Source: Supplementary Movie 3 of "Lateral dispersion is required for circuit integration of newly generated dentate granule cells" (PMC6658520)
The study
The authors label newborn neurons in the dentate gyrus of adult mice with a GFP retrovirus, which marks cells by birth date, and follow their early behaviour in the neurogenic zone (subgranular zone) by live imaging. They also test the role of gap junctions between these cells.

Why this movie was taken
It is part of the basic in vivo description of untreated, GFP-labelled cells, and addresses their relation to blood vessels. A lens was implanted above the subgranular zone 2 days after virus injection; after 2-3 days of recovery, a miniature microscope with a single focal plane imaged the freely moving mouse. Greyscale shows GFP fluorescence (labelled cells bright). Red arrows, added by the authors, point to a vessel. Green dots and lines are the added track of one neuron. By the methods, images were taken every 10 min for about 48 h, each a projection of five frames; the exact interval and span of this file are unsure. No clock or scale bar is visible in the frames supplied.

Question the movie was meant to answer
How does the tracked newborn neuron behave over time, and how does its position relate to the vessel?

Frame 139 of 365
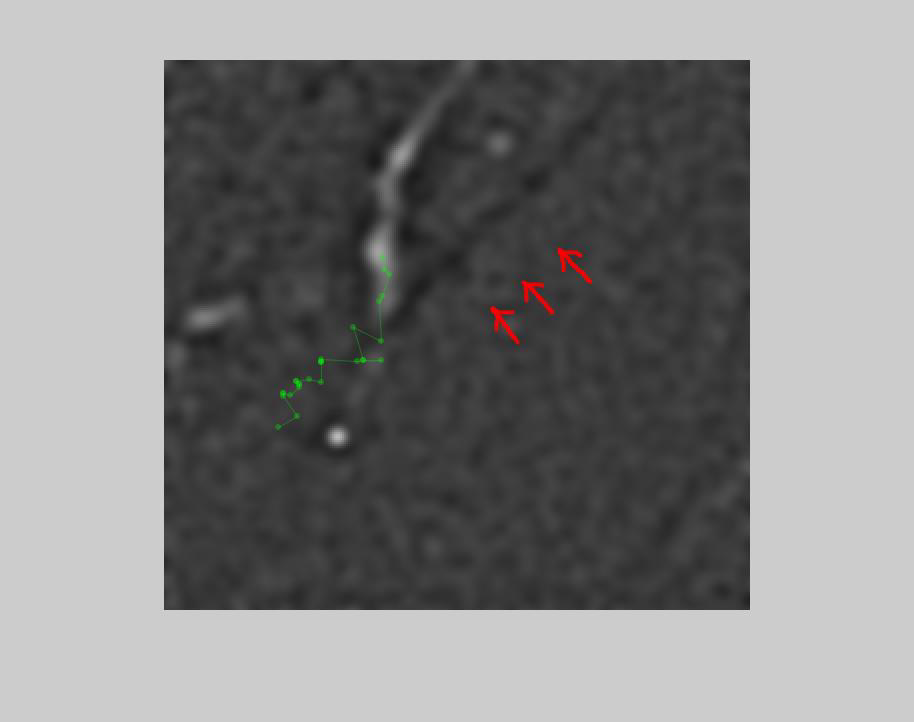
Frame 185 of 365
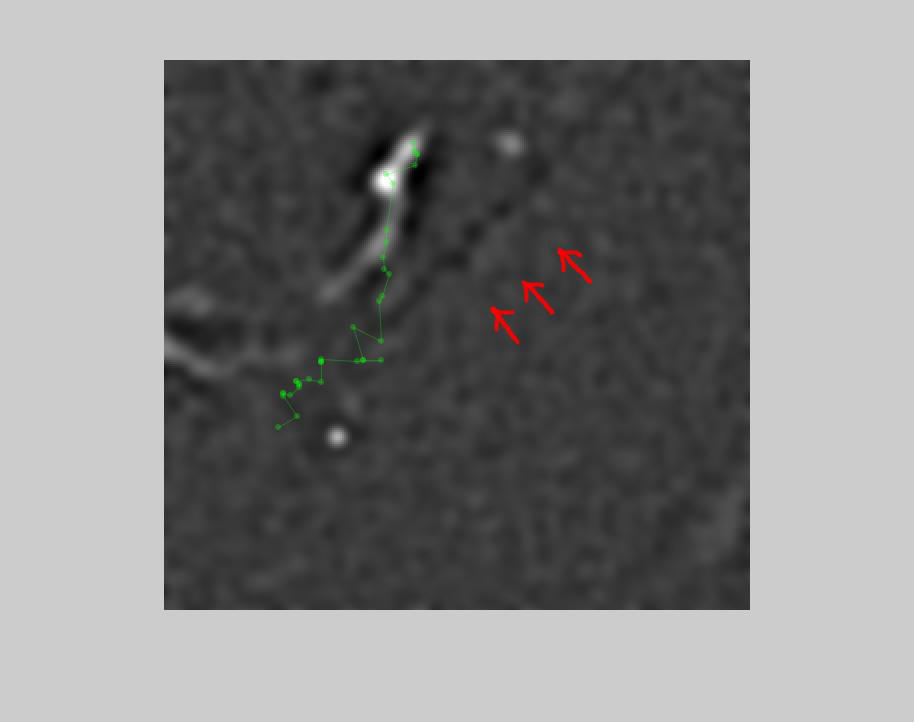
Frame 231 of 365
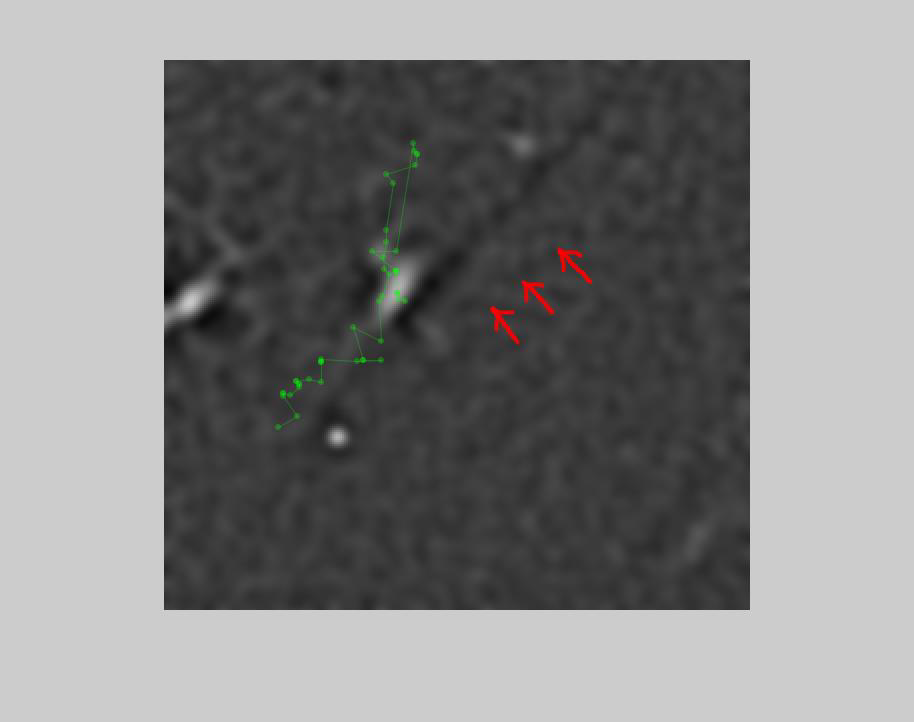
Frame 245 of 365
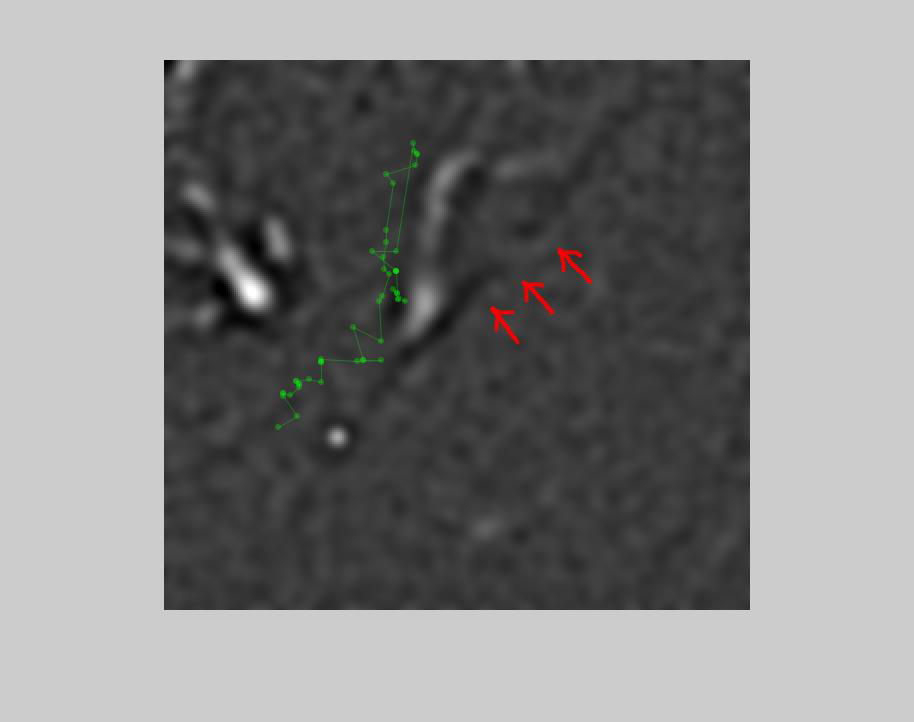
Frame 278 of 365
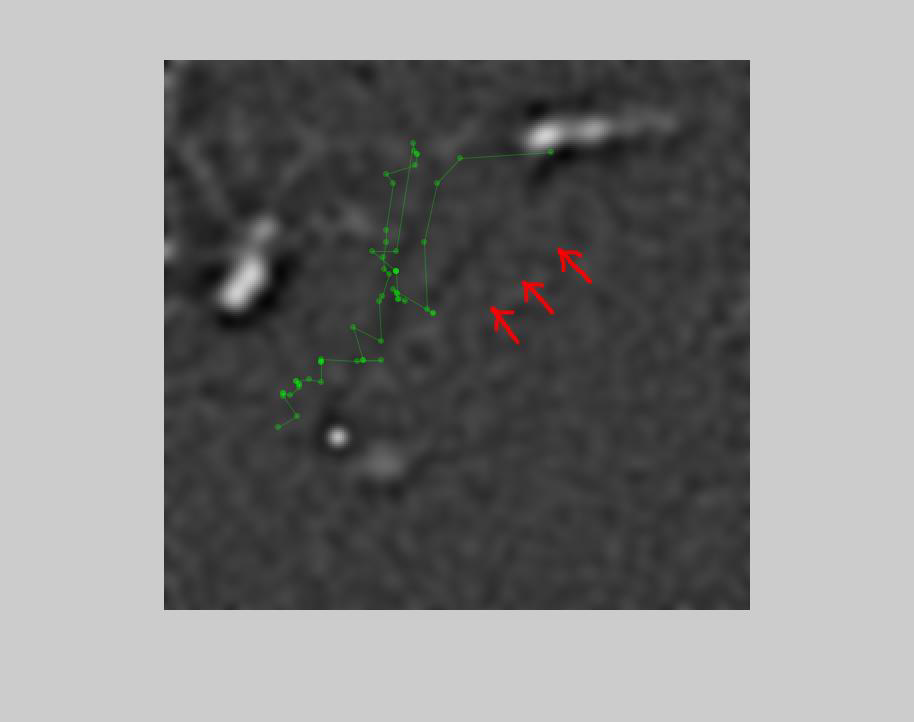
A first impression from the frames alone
A persistent faint spot near the vessel marks, in advance, the place where the neuron later turns, sends its process and pauses. Seen: a faint round spot appears by about frames 125-139 and stays close to the vessel, drifting only slightly, for roughly 100 frames. The neuron first passes it by and reverses. At 240-261 its new process bends sharply toward the spot and reaches it, the spot is no longer separate, and the soma travels around the bend (271-278) and pauses there (281-302). Inference: the spot could be an intermediate target, such as another labelled cell seen end-on or an autofluorescent perivascular cell, or it could be the distal end of the neuron's own long process crossing the focal plane. The first reading would make the sharp turn a response to a local cell-sized landmark. The second would mean the route was laid down long before the soma took it. The notes mention the spot but treat it mainly as a possible segment of the process.

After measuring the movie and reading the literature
Faint spot lies on neuron's later path
In one neuron in one movie, a faint spot sat beside a vessel for about 128 frames close to where the neuron later passed, but the turn itself falls in a break in the recording, the spot moves by itself and the overlap could be chance, so there is no good evidence that it steered the neuron.

A newborn neuron in the adult dentate gyrus climbs away from a vessel, returns, then takes a second route with a sharp bend. The first reader proposed that a faint spot near the vessel marked in advance where it would turn, send its process and pause. This is one spot, one neuron and one movie.

The deciding test cannot be run. The bend toward the spot was filmed in 0 of 1 events: frame 244 shows a short straight process and a separate spot, frame 245 the whole hook. At that boundary the vessel jumps about 26 px and the background changes more than anywhere else (0.15 against a median of 0.65). This looks like a recording break or refocus. Position along the vessel cannot be recovered across it.

A chance test also speaks against the claim. About 24% of the local area lies within 8 px of the later path, and at the spot's own distance from the vessel 67-69% of possible alignments give an overlap. The overlap is therefore weak evidence, although the simplest alignment puts the process 3 px from the spot.

Other parts fail too. The spot is 75-95 px from the bend, which is near the soma's first upper stopping place. The pause is only loosely at the spot. And the spot is not stationary: at frames 219-224 it shifts about 25 px while the tissue background does not move.

What is seen is a real spot. It becomes distinct at about frame 117 and lasts to 244, at 3-10 times the noise level, and moves with the tissue, unlike the fixed dust speck.

The best account is a fragment of a labelled cell near the single focal plane. It might be the neuron's own thin process seen in pieces; one other isolated bead ahead of the tip is later joined by the continuous cell. But the spot persists while the neuron shows no process toward it, and its brightness does not follow the soma frame by frame, so a neighbour is at least as likely. Identity, contact and cause are untested.

The source paper reports the vessel association and the reversal, not the spot, in the text, figures and supplements examined. The other four movies offer no comparable case. That a process explores before the soma follows is known in other migrating neurons. Two-colour sparse labelling with volumetric imaging would show whose fragment it is.

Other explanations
1. Fixed cell-sized landmark (autofluorescent perivascular cell or stationary labelled cell) attracting the process. For: lasts about 128 frames near the vessel and overlaps the later path. Against: not distinct before about 117 in the same session, moves about 25 px by itself, 75-95 px from the bend, approach filmed 0 of 1. No second colour, so autofluorescence cannot be tested. About 0.07.
2. Chance projection onto the path. This is about the overlap, not the identity, so it can be true together with the best explanation. For: chance rate 24% by area and 67-69% at the spot's own vessel distance. Among compact features in 84-244 that are not the dust speck or the tracked soma, the spot of interest is the only one on the later path; the others, a lasting one at about (160, 240), a brief one at (235, 54) and a few single-window ones, lie 45-164 px away, but most are outside the strip the neuron used. Against: the simplest alignment gives an overlap within 3 px. About 0.45 that the overlap is chance.
3. Camera dust, noise or compression. Rejected: it moves with the tissue and is 3-10 times the null; the speck is fixed within 1 px.

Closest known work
Nearest opened: PMC11412908 (passages read). Cortical interneurons split the leading growth cone into branches, one of which collapses and is lost, and reorient by extending new protrusions while retracting others. Same: the process goes one way or another before the soma follows. Differs: embryonic interneurons; no spot ahead of the process. Left as new: only that one persistent labelled spot lay near one adult dentate neuron's later path, with cause untested.
PMC6658520 (source, opened by keyword): same cell, vessel association and reversal; no spot.
PMC12563554 (opened, passages read): two-photon imaging of vessel-guided new olfactory bulb neurons with migratory and resting phases; other region, no landmark claim in the passages read.
PMC8583928 (opened, passages read): review of vessels and neuroblasts in the rostral migratory stream; no landmark in the passages read.
Sun et al. PNAS 2015 (migration along vessels in adult dentate), cited in source and peer review, was not returned by searches and not opened.

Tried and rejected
Background registration across 244/245: 0.19-0.22, barely above its own 95th percentile (0.18-0.20), while the same method gave about 0.69 within sessions, so alignment along the vessel is unknown. Chance test: 24% by area, 67-69% at fixed vessel distance, against the claim. Spot elongation as a process segment: ratio only about 1.1-1.4. Spot-soma brightness link: slow trend only, frame-to-frame rho -0.09. Pause at the spot: inconsistent, 63, 34 and 4 px. The first contact sheet failed to draw two other movies; replaced by view_frames.

